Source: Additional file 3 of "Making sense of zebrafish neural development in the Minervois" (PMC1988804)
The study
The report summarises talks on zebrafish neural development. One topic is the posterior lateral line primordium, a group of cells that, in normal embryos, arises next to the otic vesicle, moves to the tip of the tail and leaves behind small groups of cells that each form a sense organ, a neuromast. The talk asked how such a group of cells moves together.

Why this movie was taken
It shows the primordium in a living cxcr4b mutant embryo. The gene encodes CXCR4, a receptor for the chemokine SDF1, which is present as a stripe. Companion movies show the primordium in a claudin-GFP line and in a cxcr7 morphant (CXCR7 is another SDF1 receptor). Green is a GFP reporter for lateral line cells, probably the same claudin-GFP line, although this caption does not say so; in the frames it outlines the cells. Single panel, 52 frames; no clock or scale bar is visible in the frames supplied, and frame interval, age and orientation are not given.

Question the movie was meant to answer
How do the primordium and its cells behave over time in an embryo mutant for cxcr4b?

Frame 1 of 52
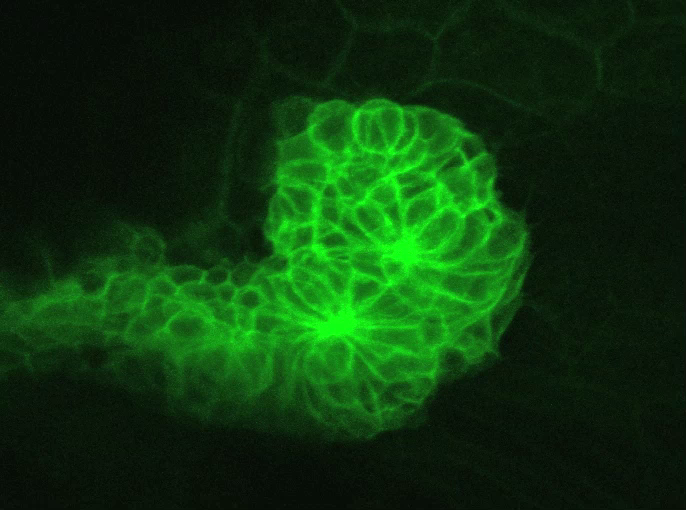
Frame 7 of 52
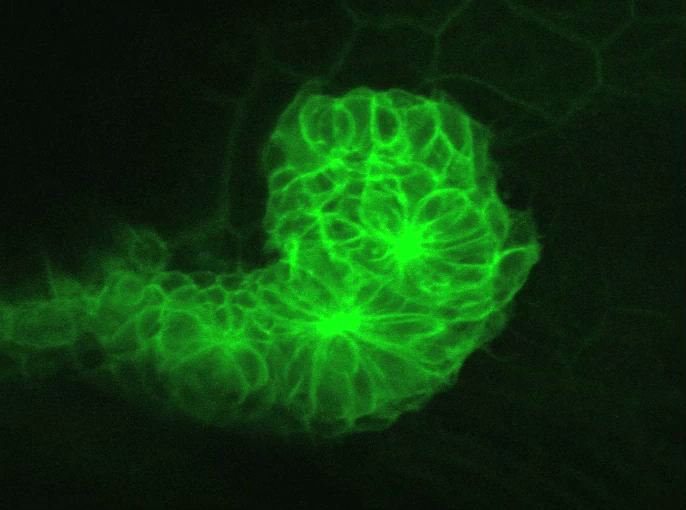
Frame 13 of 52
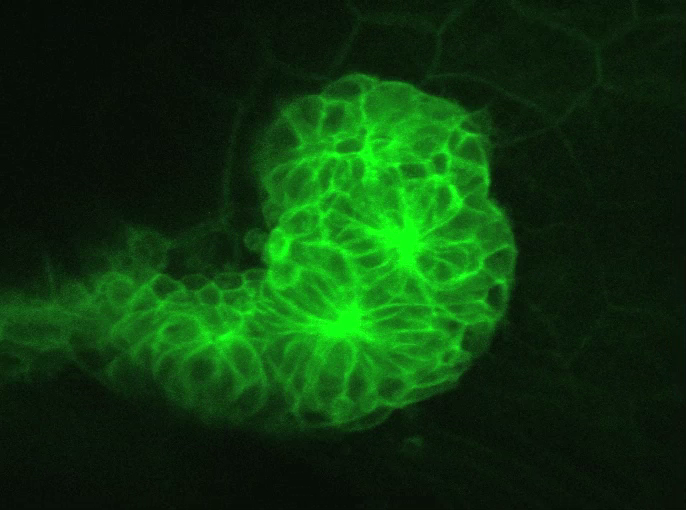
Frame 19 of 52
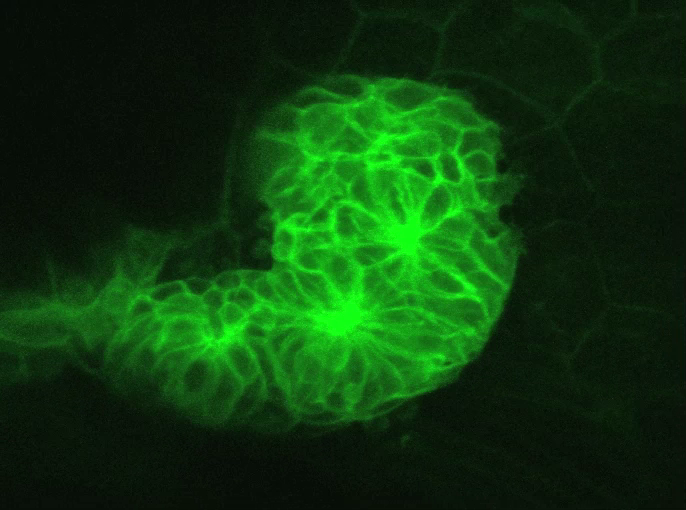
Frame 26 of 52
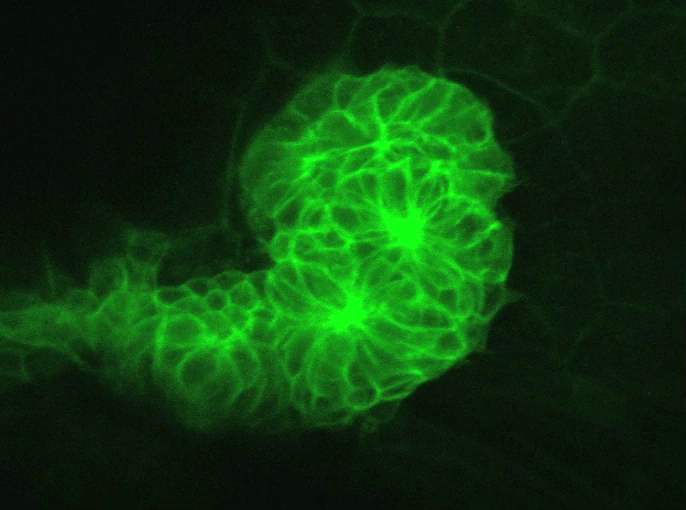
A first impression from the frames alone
The rotation has the same sense as the existing hook, so it may be a stalled U-turn. Frames: the group is already bent back at frame 1, with a faint sheet-like fringe at the corner between tip and inner side (clearest in frames 1-9). Later the cells circulate in the direction that continues this bend, from the outer bend over the tip and down toward the notch. Inference: instead of choosing a rotation sense at random, the cells may be following the group's own curled axis, with the tip/inner fringe as a weak front heading back toward the strand. The notes treat the rotation as lacking any front, and this would give it a hidden polarity.

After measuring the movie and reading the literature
Stalled mutant primordium swirls along its hook, after reversing
In one fish embryo lacking the guidance receptor CXCR4b, the stalled, hook-shaped lateral line group ends up swirling in the direction of its bend, but its outer rim earlier slid the opposite way with the same hook, so the bend does not by itself fix the direction.

The decisive test, hook sense against rotation sense in many mutants, cannot be run here: this is one hooked primordium. A within-movie test could be run, and it went against a fixed hook-set direction.

In a normal embryo the primordium is a straight, tapered group that travels to the tail. Here, without the receptor CXCR4b, it is bent back from the first frame. The first reader saw that its circulation continues the bend and proposed a stalled U-turn led by a weak front at the inner tip.

The late match of sense is real. In frames 29-52, 73 of 74 tracked junctions on the outer bend, tip and inner side moved counter-clockwise, the sense of the hook, and flow closes along the base. Skin drift is far too slow to explain it. The same rotation measure is near zero in the control and the cxcr7 morphant.

The sense was not fixed, however. The outer bend went with the hook in frames 1-6 (14 of 17 tracks), against it in frames 6-13 (17 of 19) and 13-21 (6 of 7), then with it again in 21-29 (11 of 13), while the hook stayed. Nor did the tip or inner corner steadily lead: in frames 13-21 only 3 of 9 tip tracks went with the hook, and 4 of 6 inner tracks went against it. Block-matching does show the tip creeping with the hook over frames 6-21, so this point is unsettled.

The fringe is a poor candidate front. It looks like a flat cell flap in frames 1-9, before any sustained swirl, and later is mainly out-of-focus lobe. Sharp protrusions also arise on the outer bend. The lobe does lean toward the notch, but the net turn is only 34 degrees, which further bending could partly explain.

The source report says only that migration fails; Figure 4 does not show this experiment. Both ingredients are known elsewhere: tumbling in cxcr4b-mutant primordia carrying wild-type cells and in lef1 chimeras, and U-turns with the leading region in front at SDF1 gaps, with CXCR4 working. In cultured clusters either sense is equally likely.

The movement is seen; every cause is untested. My reading, about 63%, is ordinary tumbling whose final sense agrees with its hook by chance or loose geometry. Hidden polarity keeps about 17%, passive bending 15%. What remains new is small: in one mutant primordium, the rim reversed under a constant hook before settling along it.

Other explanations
1) Stalled U-turn with a hidden polarity along the curled axis. For: final sense equals hook sense (n=1); tip ccw by block-matching in frames 6-21 and 7 of 12 tip tracks in 6-13; inner edge advances, outer retreats; in true U-turns the leading region stays in front (PMC1847803). Against: bend clockwise in 17 of 19 tracks; tip only 3 of 9 ccw in frames 13-21 and inner tracks mostly clockwise in 6-13 and 13-21; closed return along the base; fringe not tied to onset; no leading-cell marker. About 17%.
2) Passive further bending by crowding or growth. For: net turn only 34 deg, rosette pair turns about as much. Against: rim shear, 7 px/frame bursts at the tip while rosettes move slowly; initial reversal. About 15%.
3) Artefact. Skin drift is 0.2-0.3 px/frame and three motion methods agree on the late swirl and the outer-bend reversal; rolling in depth could mimic some rim motion. About 5% for the swirl. Separately, about 65% that the later fringe (after frame 11) is mostly out-of-focus lobe.

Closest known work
Nearest opened: PMC6107837, a review reporting that Haas and Gilmour 2006 saw tumbling of wild-type cells in cxcr4b-mutant primordia, and that lef1 chimeras stop and tumble (McGraw 2011). Same: tumbling of a guidance-poor primordium. Differs: chimeras; no link of sense to hook in the passages read. 
PMC1847803 (opened): a primordium at an SDF1 gap may double on itself in a 'spectacular U-turn', leading region in front, in one tenth of cases; cxcr7 is ubiquitous in primordia stalled without cxcr4b. Differs: that U-turn has working CXCR4 and follows SDF1. 
PMC9943890 (opened): epithelial clusters rotate, either sense equally likely; cites switches of sense. Differs: cultured cells. 
PMC7688310 (opened): flat superficial sheath cells with lamellipodia under the skin, a possible identity for the early fringe; not cxcr4b mutant. 
Haas and Gilmour 2006 and McGraw 2011 themselves were not opened. Left as new: only that, in one mutant primordium, the sense reversed under a constant hook before settling along it.

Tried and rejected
Drift or display as the cause: skin flow 0.2-0.3 px/frame, steady brightness, under 1% saturated pixels. Constant rotation sense: rejected by flow, block-matching and junction tracking. Persistent tip lead, claimed in my first draft from block-matching: not upheld by tracking in frames 13-21 (3 of 9 ccw). Sharp, lasting fringe: not upheld after frame 11; left open for frames 1-9. Full revolution: rejected, 34 deg net. Same solid-body measure near zero in S1 and S2. Ten searches found no test of hook sense against rotation sense; PMC5393887 and PMC8631670 passages had nothing on it.

